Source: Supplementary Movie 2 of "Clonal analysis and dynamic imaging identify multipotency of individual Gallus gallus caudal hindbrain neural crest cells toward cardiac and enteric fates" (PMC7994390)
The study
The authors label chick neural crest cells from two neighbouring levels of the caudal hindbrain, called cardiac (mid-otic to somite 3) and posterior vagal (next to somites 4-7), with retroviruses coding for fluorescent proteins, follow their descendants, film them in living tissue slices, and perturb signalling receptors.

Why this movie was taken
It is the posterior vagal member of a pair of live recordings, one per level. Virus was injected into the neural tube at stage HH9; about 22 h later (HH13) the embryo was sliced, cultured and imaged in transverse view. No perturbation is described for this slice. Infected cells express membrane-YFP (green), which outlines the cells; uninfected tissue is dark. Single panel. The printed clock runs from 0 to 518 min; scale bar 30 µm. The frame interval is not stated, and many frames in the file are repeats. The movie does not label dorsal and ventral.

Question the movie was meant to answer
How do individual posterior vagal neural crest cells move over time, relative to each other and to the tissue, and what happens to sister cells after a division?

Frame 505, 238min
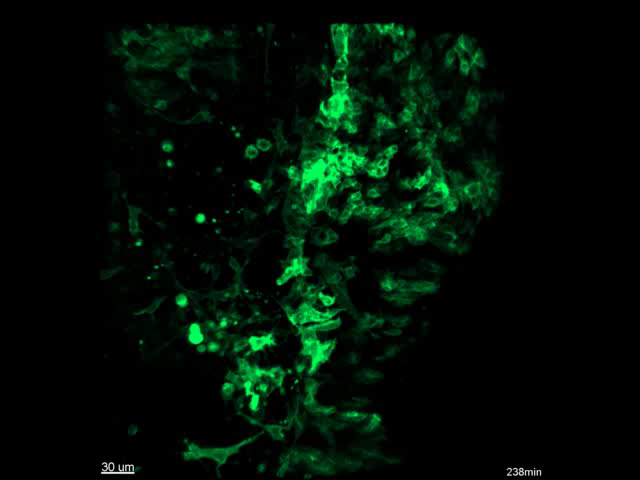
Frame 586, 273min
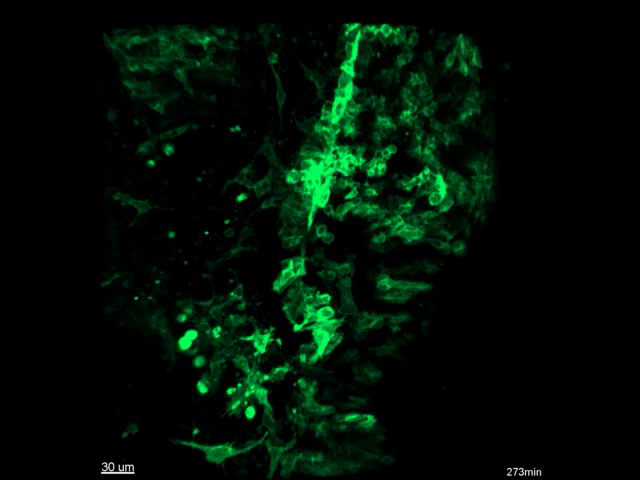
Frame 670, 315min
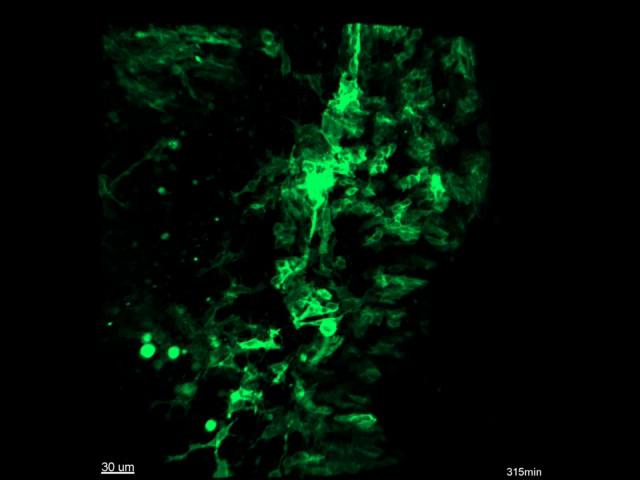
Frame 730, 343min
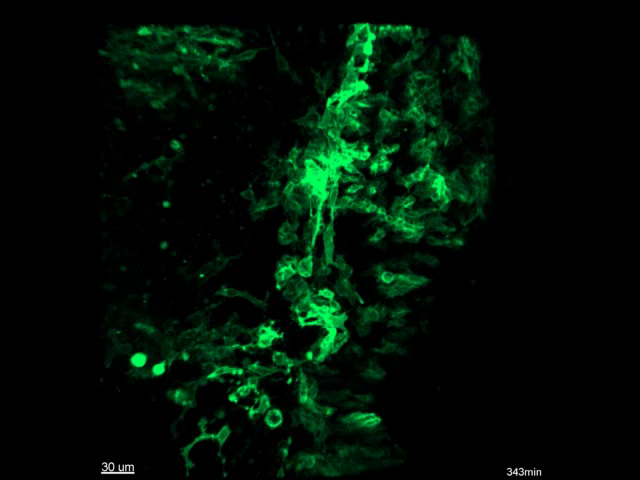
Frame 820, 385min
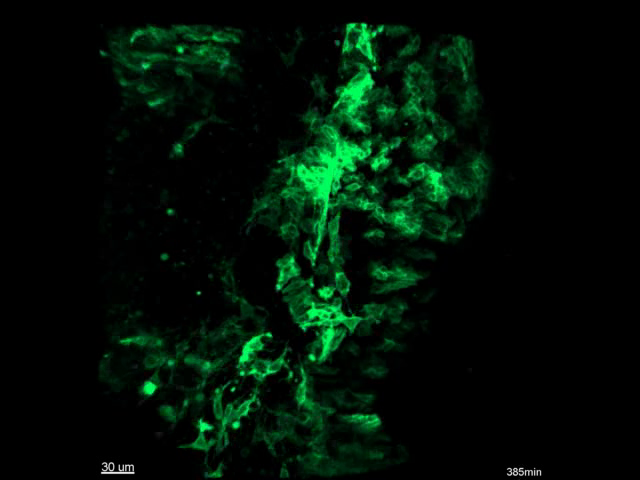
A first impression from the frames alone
One straight tapered projection persists for over four hours while other contacts turn over in minutes to tens of minutes. Seen: by 238-252min the upper mass has a pointed extension toward the lower mass. It is roughly 50 µm long by eye, and every later sampled frame to 518min shows it, varying in brightness and width but keeping its line. The notes do not follow it, although chains, bridges and probes elsewhere come and go. Cells repeatedly sit at its tip, including the round cell at 343min and a ring-like cell at 459min. Inference: it may be a very stable protrusion, a stretched cell, a cell file on a basement membrane, or a thin sheet seen edge-on. If it is one cell's process, it marks a contact class unlike the transient crest contacts and could hold the two masses together or guide cells between them.

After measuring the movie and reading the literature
Thin lasting border line that changes over time
In one living chick slice, a thin straight process grew downwards along a tissue border for about an hour and a half and met a cell that then divided; a line stayed there to the end of the film, but its upper part widened and dimmed for about an hour, so whether it is one lasting projection or a succession of cells cannot be settled from this flat film.

This concerns one line in one slice, seen in projection. Whether it is one cell or several cannot be tested without the z-stack, and its cell type, substrate and any pulling force are unknown.

The line is real. After repeats are removed, about 149 time points remain, 3.5 min apart. Its upper part stands out in 26 of 26 printed time points from 252 to 514 min, and the streak does not break. But it was not ~50 um long at the start. It begins as a short point under the upper mass and extends ventrally at about 15 um/h, with pauses, until ~322 min. It also shifts about 30 um sideways, partly with the tissue.

From ~294 min a lower cell points up towards the tip, and the two meet in projection at about 320-336 min. That cell rounds and is two bodies by 354 min (one event). The lower leaves; the upper stays at the tip, where a ring-like profile remains to the end, followed by eye.

From about 413 min the bright narrow upper part gives way to a dimmer, wider spindle. Signal falls from about 190-210 to 96 and returns to 177. In the last half hour it is bright with its own triangular head. I favour a succession of cells along a border, at about even odds. Several results count against this: the foot stays; a template from 354 min still matches at 0.74 after 164 min; the lower mass also dims by about 21%; some widening occurs at other times; and the averaged profile has one peak. One lasting process remains a serious rival.

The contrast with other contacts is weak. Template similarity at 60 and 119 min was 0.60 and 0.69 for the line, 0.53 and 0.55 for mesenchyme (n=111), and 0.78 and 0.71 for labelled tissue (n=390). Contact lifetimes were not measured.

No clear match was seen in 2 other movies, but long tracks in Movie 1 were not inspected one by one and Movie 3 is unsuitable.

The source paper shows the line in Fig. 4g and Supplementary Fig. 3b, unmarked; the passages read describe random individual migration. Zebrafish trunk crest moves in chains with long leaders, sustained dynamic contacts and divisions whose daughters take different roles. What is left as new is one chick example in which a daughter stayed at the tip: a new case of a known kind.

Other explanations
1. One cell whose process lasts throughout while its body slides into it or its depth changes. ~0.3. For: continuous streak, steady foot, late template match, lower mass dims too. Against: the bulge was not seen to travel (by eye); the line dims about two-fold, more than the lower mass.
2. An early neuron growing an axon along the border. ~0.08. For: straight and advancing. Against: usually 4-9 um wide, no growth cone resolved. No marker; whether the line lies inside the neural tube is unlabelled.
3. A folded sheet or epithelial edge seen on end. ~0.05. Against: advancing pointed tip and later dark space on both sides.
4. Display, drift or projection artefact. ~0.04. Repeats removed; saturated pixels 0.23% overall though the upper mass is saturated; tissue mean steady. Overlap in depth cannot be excluded for the contacts.
The tether idea is untested.

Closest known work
Nearest opened: PMC4893160 (passages). Zebrafish trunk crest migrates as single-cell chains between neural tube and somite; contacts are sustained but very dynamic; leaders are long (primary axis 42.8 um); when a leader divides, the front daughter becomes leader and the back one follower in 16 of 19 cases. Same: dorsoventral line, long cells, contacts over hours, a division with daughters taking different paths. Differs: species, level, and here the foot stalls. Left as new: only one chick posterior vagal example, with a daughter staying at the tip.
PMC7994390 (source, opened): same recording, structure visible, not described in the passages read.
PMC10482005 (passages): live chick neural tube and axon elongation; bears only on the neuron rival.
PMC3024975 (passages): chick commissural axons, examined at HH22-23, later than here.
PMC4301650 and PMC9214262: abstract openings only; zebrafish crest filopodia, and trunk crest asymmetric division. Nine searches found no paper describing this structure; that is a limited search.

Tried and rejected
The first ridge tracer used a fixed position and lost the line before ~130 and after ~480 min; replaced by a drifting prior, which is itself guided by positions read by eye. Tip readings after ~325 min merge with the tip cell and were left out of the speed fit; the contiguous-contrast tip in a check is unreliable after 300 min for the same reason. Single-start template survival was too variable (line 0.34 to 0.86 at 119 min), so 7 starts were pooled. Those tests follow any bright texture, not only contacts, and the regions were drawn by position; they do not measure contact lifetimes. The segment tracker fragments lines and its longest track (350 min) starts in another structure, so it was not used for a lifetime. The averaged cross-profile did not confirm a hollow body. The tip-cell area includes neighbours and was not used. My earlier claim that the line is 'as stable as its tissue' was dropped: at 28 and 60 min it scores below it.

